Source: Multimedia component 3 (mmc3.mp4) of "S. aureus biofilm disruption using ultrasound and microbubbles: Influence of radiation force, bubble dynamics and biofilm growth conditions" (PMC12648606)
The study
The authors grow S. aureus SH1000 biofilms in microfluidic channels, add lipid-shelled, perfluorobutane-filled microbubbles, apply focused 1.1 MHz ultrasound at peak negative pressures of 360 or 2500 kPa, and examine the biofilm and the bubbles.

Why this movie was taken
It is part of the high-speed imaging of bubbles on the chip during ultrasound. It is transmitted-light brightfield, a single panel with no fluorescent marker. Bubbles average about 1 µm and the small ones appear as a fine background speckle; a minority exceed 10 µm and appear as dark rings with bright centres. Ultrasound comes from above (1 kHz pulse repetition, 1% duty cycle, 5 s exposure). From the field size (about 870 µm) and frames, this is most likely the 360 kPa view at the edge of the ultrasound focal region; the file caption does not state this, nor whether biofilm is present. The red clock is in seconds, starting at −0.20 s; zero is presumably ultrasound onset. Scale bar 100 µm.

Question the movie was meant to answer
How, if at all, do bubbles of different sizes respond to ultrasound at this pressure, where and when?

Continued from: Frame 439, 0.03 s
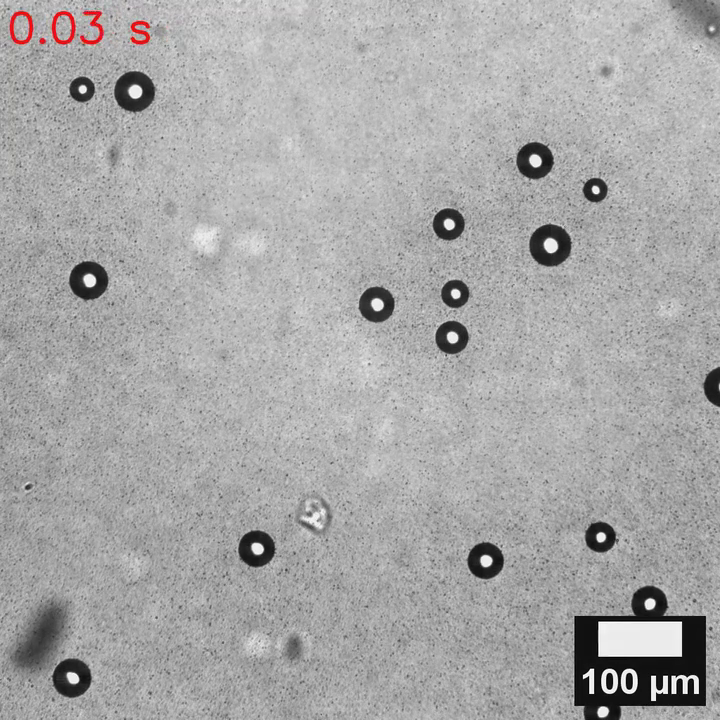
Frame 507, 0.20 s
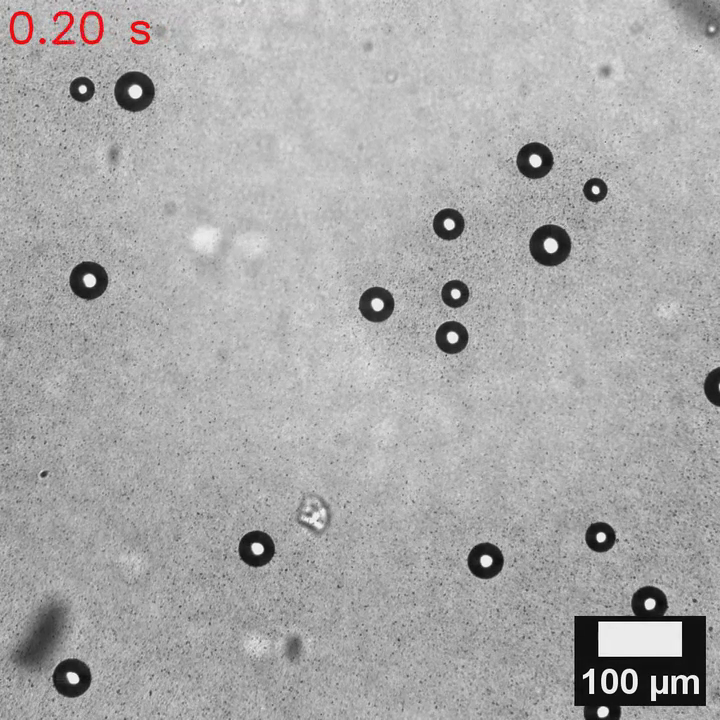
Small-bubble loss continues over these roughly 170 pulses, but it slows. The region beside the central large-bubble group mainly becomes smoother, and its fringe below the group keeps thinning, while dense speckle at the left margin and across the lower field hardly changes. The boundary therefore sharpens more than it advances. That fits a local pressure threshold, with bubbles at the fringe needing more pulses, perhaps because weaker driving strips their shells and gas cumulatively. Speckle among the grouped large bubbles still outlasts its surroundings, consistent with shielding.

Mobile small bubbles go on retreating from the large ones, slowing to about 10 µm/s. The intermediate particle moves about 24 µm toward the cleared zone at a nearly constant 140 µm/s. If radiation force acts only during the 10 µs pulses, drag should stop a particle this small within microseconds, so it would move at roughly 14 mm/s in each pulse and rest between them. Mobile dots beside it head the same way at only about 20 µm/s, and others stay fixed, again favouring a size-dependent force over streaming. The large bubbles remain unmoved and unchanged in size. This is still the replay, so it adds no independent repeat.

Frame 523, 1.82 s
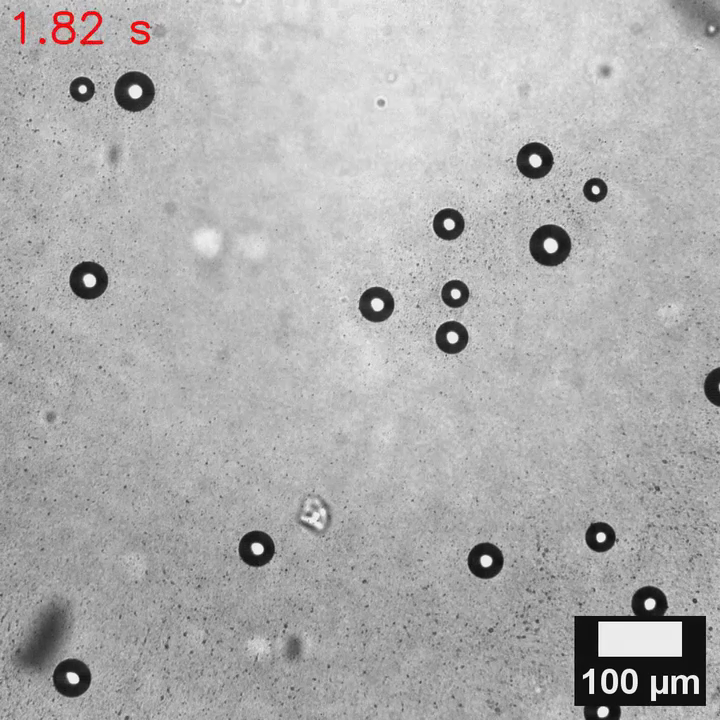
The surviving small bubbles are now coarsening: over about 1,600 pulses (some 16 ms of sound), fine speckle gives way to fewer, larger, darker dots, most clearly across the lower field and at lower right, and more modestly among the grouped large bubbles. The change is slight by 1.0 s and obvious by 1.82 s. Similar bubbles pulsating in phase attract, so clustering or fusion is likely; the larger dots are hard to explain by gas loss alone. In the lower field the coarse dots multiply mainly 50–80 µm from the nearest large bubble, some in a row roughly midway between neighbours, and not close to them. Repulsion from the large bubbles may sweep small ones into these lanes, where they meet and join. The "levelling off" at 0.38 s was only a slowdown, and shielding probably delays loss instead of preventing it.

The intermediate particle keeps slowing, from about 100 to below 50 µm/s. Blurred but recognisable at 1.0 s, it has by 1.82 s probably turned away from the cleared zone and changed depth. This weakens simple attraction toward peak pressure and leaves streaming or scattered sound possible. The large bubbles remain fixed and unchanged in size.

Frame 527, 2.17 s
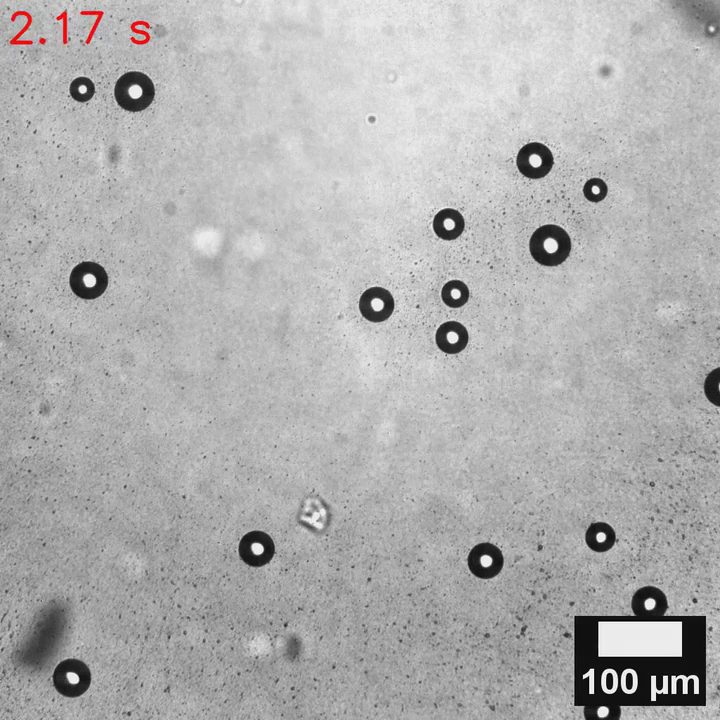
The small bubbles continue to coarsen, more slowly: over about 350 pulses (3.5 ms of sound), fine speckle changes little while coarse dots grow more conspicuous at lower right. There, a dark, irregular clump gives way to a round ring about 6–7 µm wide roughly 8 µm away, shifted in the direction that neighbouring speckle has been drifting. That would fit clustered bubbles fusing into one near resonant size, but the merger itself is not seen and the ring could have arrived from elsewhere. Many coarse dots among the grouped large bubbles hold their places, as if trapped or near a wall.

A particle about 9 µm wide above that group travels roughly 23 µm down the field, at about 65 µm/s, while the blurred particle near the left margin drifts the other way at about 35 µm/s. Motion in opposite directions and probably at different depths could mean recirculating streaming, but radiation force toward or away from particular pressure zones, with a sign that depends on bubble size, would also do this. The large bubbles stay fixed and unchanged in size.

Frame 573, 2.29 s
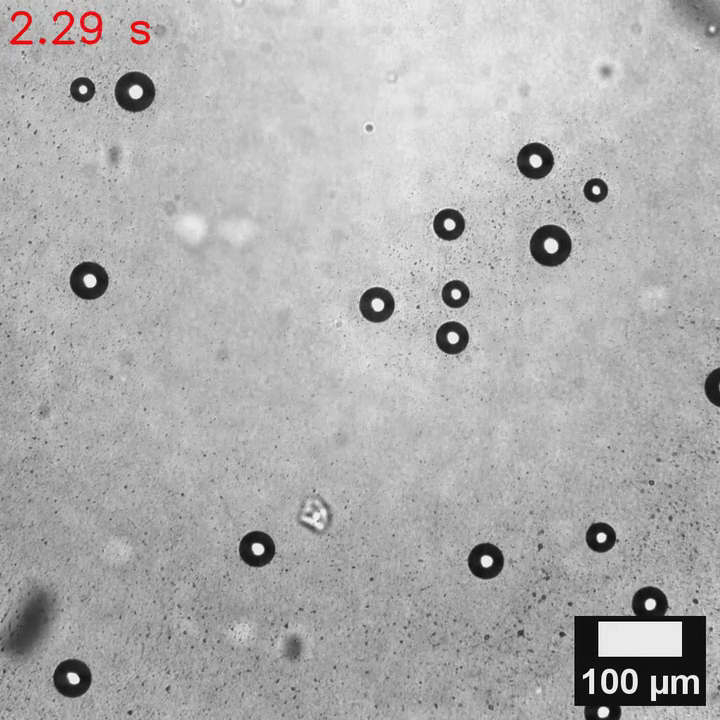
The small-bubble population barely changes over about 120 pulses (1.2 ms of sound): speckle and coarse dots persist, and the round ring at lower right keeps its place, so any coarsening is now too slow to see. The retreat of small bubbles from the large ones has faded to about 1 µm/s, from nearly 20 µm/s at onset, perhaps because the responsive ones have moved away, merged or vanished. Some dots below the central group still drift at about 20 µm/s, so the sound is probably still acting.

What changes is another layer. From about 2.25 s, out-of-focus bright patches across the field and the dark elongated object at lower left move together by roughly 25 µm, fastest near the end, while other blurred objects stay put. Such uniform motion over hundreds of microns does not look like local streaming around bubbles. It could be bulk flow at another depth, or movement of material outside the channel, perhaps in the coupling or light path. The large bubbles keep their sizes and arrangement, but the in-focus scene shifts together by up to 1 µm, hinting at slight mechanical movement.

The roughly 9 µm particle first continues slowly down the field, about 4 µm, then pauses and jumps another 7 µm just as the layer lurches the opposite way. Only the slow part is likely to be its response to sound; the jump probably belongs to the disturbance.

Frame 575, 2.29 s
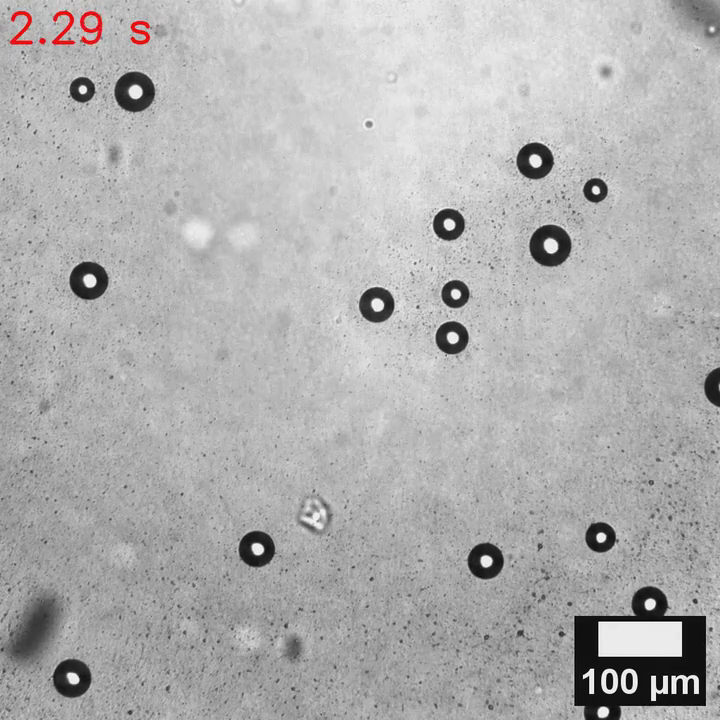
The small bubbles show no further loss or coarsening, as expected when the clock allows fewer than 10 ms, or about ten more pulses. The out-of-focus layer, however, is now moving fast: the bright patches and the dark elongated object at lower left shift together by about 10 µm, down and to the right, at over 1 mm/s. In-focus dots, large bubbles and several other blurred objects stay within about 1 µm.

Such uniform motion across the field suggests a mechanical disturbance or movement of material outside the channel, rather than streaming around individual bubbles. The roughly 9 µm particle moves about 4 µm up the field, at over 400 µm/s, undoing much of the jump it made when the layer lurched. It therefore swings opposite to the layer and in step with it. A brief fluid push, or tilt that shifts objects at different depths in different directions, could do this; neither bears on the slow downward travel seen from 2.17 s. The dots that hold still through this are probably stuck to, or very near, a wall.

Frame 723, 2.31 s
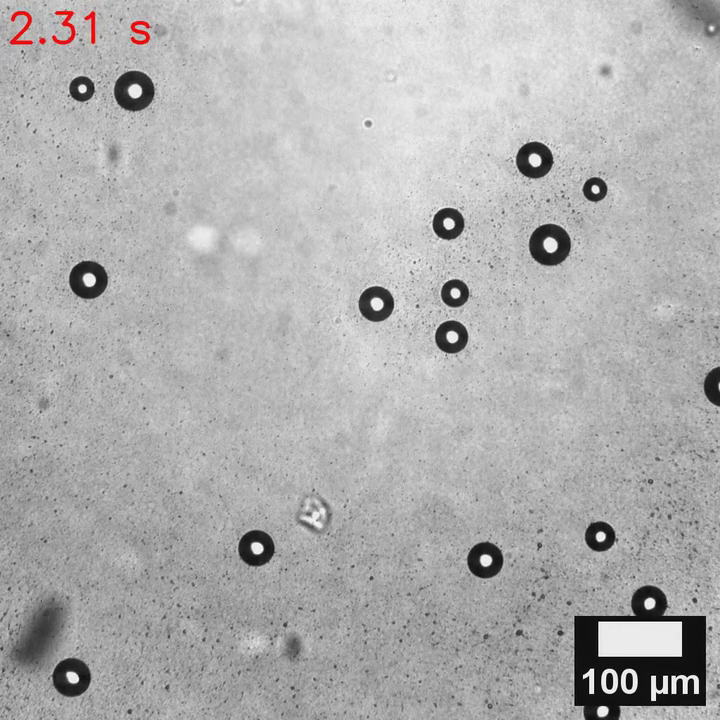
The small bubbles show no further loss or coarsening over about 20 ms, or roughly 20 pulses. Coarse dots, the speckle among the grouped large bubbles and the round ring at lower right all persist, and the large bubbles keep their sizes.

The out-of-focus layer slows and reverses: its bright patches and dark elongated object move together about 12–14 µm down and to the right, back to where they began, then fall back by roughly 4–5 µm. A shared recoil suggests vibration or elastic rebound, probably of the chip, coupling or light path, and weakens my case for bulk flow. The in-focus scene also shifts by about 1 µm as a unit. The roughly 9 µm particle rises a further 2–3 µm as the layer returns, then settles back by about as much, so it follows the same swing in reverse and ends within about 2 µm of its place before the jolt.

Apart from that small backward step of the layer, the clock stays at 2.31 s with everything motionless, so playback is probably held. That stillness does not show that the response has ended, and the rest of the 5 s exposure is unseen.

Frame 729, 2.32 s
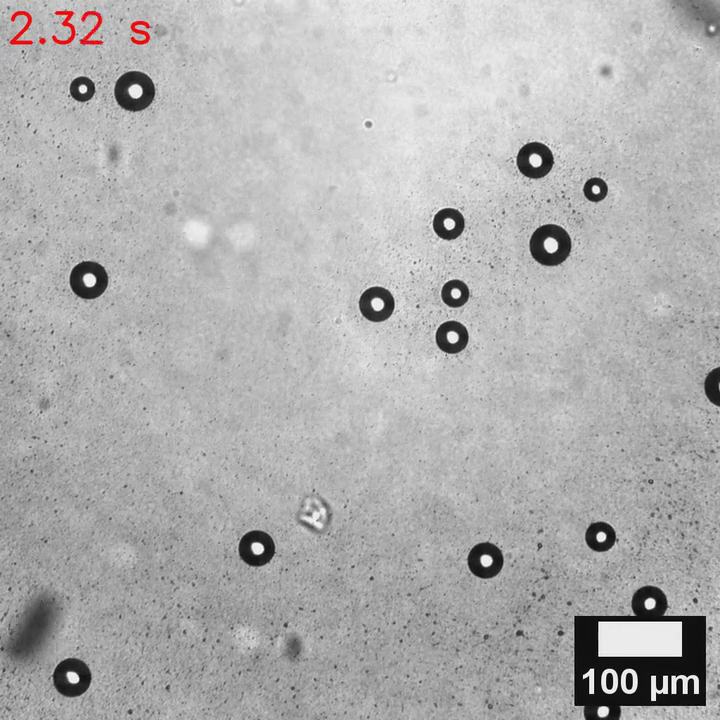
The small bubbles show no further loss or coarsening, as expected when the clock advances only about 10 ms, or roughly ten pulses: coarse dots, the speckle among the grouped large bubbles and the round ring at lower right all persist. The large bubbles keep their sizes and arrangement, and the roughly 9 µm particle stays put to within about 1 µm.

Motion has resumed, so the halt I noted at 2.31 s was a pause in playback rather than the end of the recording. The out-of-focus patches and dark elongated object continue their recoil, moving together about 10 µm up and to the left, at roughly 1 mm/s. Other blurred objects stay with the in-focus scene, which itself shifts only about 1 µm, the opposite way. This supports the idea that the moving layer is mechanically separate, probably outside the channel, and that its swing is not a bubble response. Coarse dots hold still throughout, so no matching flow reaches their plane.

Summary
Lipid-shelled gas microbubbles respond to sound by pulsating, which can push, fuse or destroy them. Before the clock reached zero, this suspension was at rest, with evenly spread fine speckle (mostly small bubbles, probably) and about sixteen 30–50 µm bubbles. From 0.00 s, small bubbles were lost within a few presumed pulses, first above and left of the central large-bubble group. Loss spread and slowed by 0.2–0.4 s, probably through shell disruption, gas loss or fusion. At the same time, mobile small bubbles moved away from every large bubble, at nearly 20 µm/s at first, about 7 µm/s by 0.4 s and about 1 µm/s by 2.2 s. Speckle lasted longer among the grouped large bubbles and near the left and lower margins. By 1.82 s, the survivors had coarsened into fewer, darker dots, suggesting clustering or fusion. One intermediate particle moved from onset at about 140 µm/s, later slowing and turning. Large bubbles showed no lasting change. From about 2.25 s, a blurred layer swung and recoiled, probably mechanically, outside the channel. The early sequence was replayed, so it is one experiment. The movie stops at 2.32 s of a 5 s exposure.

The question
The movie answers this partly. Small bubbles respond promptly and unevenly: compare −0.20 s or −0.05 s with 0.01 s, where speckle has thinned beside the central group. Survivors are pushed away from large bubbles, then coarsen, clearest at lower right at 1.82 s and 2.32 s. Large bubbles keep their places and diameters throughout, apart from a shared shift of about 1 µm late on. The frame rate, roughly one per 2 ms, cannot resolve oscillation at 1.1 MHz, but the retreat of their small neighbours suggests they do pulsate or scatter sound. In other movies of the study, presumably at higher pressure, similar large bubbles gather into clumps within tens of milliseconds, so their stillness here fits the lower pressure. Intermediate bubbles remain poorly sampled, with only a few moving particles. The pressure is inferred, and no biofilm is identifiable, so effects on it remain untested.

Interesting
First, the large bubbles seem to shape the response around them. Small bubbles move away from all of them from onset (0.00–0.46 s), yet survive longer near them inside the cleared zone (0.01–1.82 s). The retreat is well supported; repulsion between bubbles pulsating out of step is its likely cause, with streaming the alternative. Lowered pressure near large bubbles is a guess of moderate confidence, since a pre-existing pressure minimum would look similar. Mapping pressure with a hydrophone, adding gas-free tracer beads and repeating without large bubbles would test both.

Second, survivors coarsen, in the lower field mainly 50–80 µm from large bubbles, and a 6–7 µm ring appears at lower right by 2.17 s, close to the free-bubble resonant size at 1.1 MHz. Repulsion may herd small bubbles together, and fusion may create stronger local drivers of flow, which could matter to biofilm. Coarsening is fairly certain; herding and fusion are guesses. Mixing bubbles with two shell dyes, at several concentrations and higher magnification, would distinguish fusion from clustering.

Third, the intermediate particle is still before zero, moves promptly, then slows and turns, if it is the same particle at 1.82 s. Nearby mobile dots move the same way several times more slowly, which favours a size-dependent radiation force over streaming without settling it. Tracer beads, focal stacks and switching the sound off mid-run would separate these.

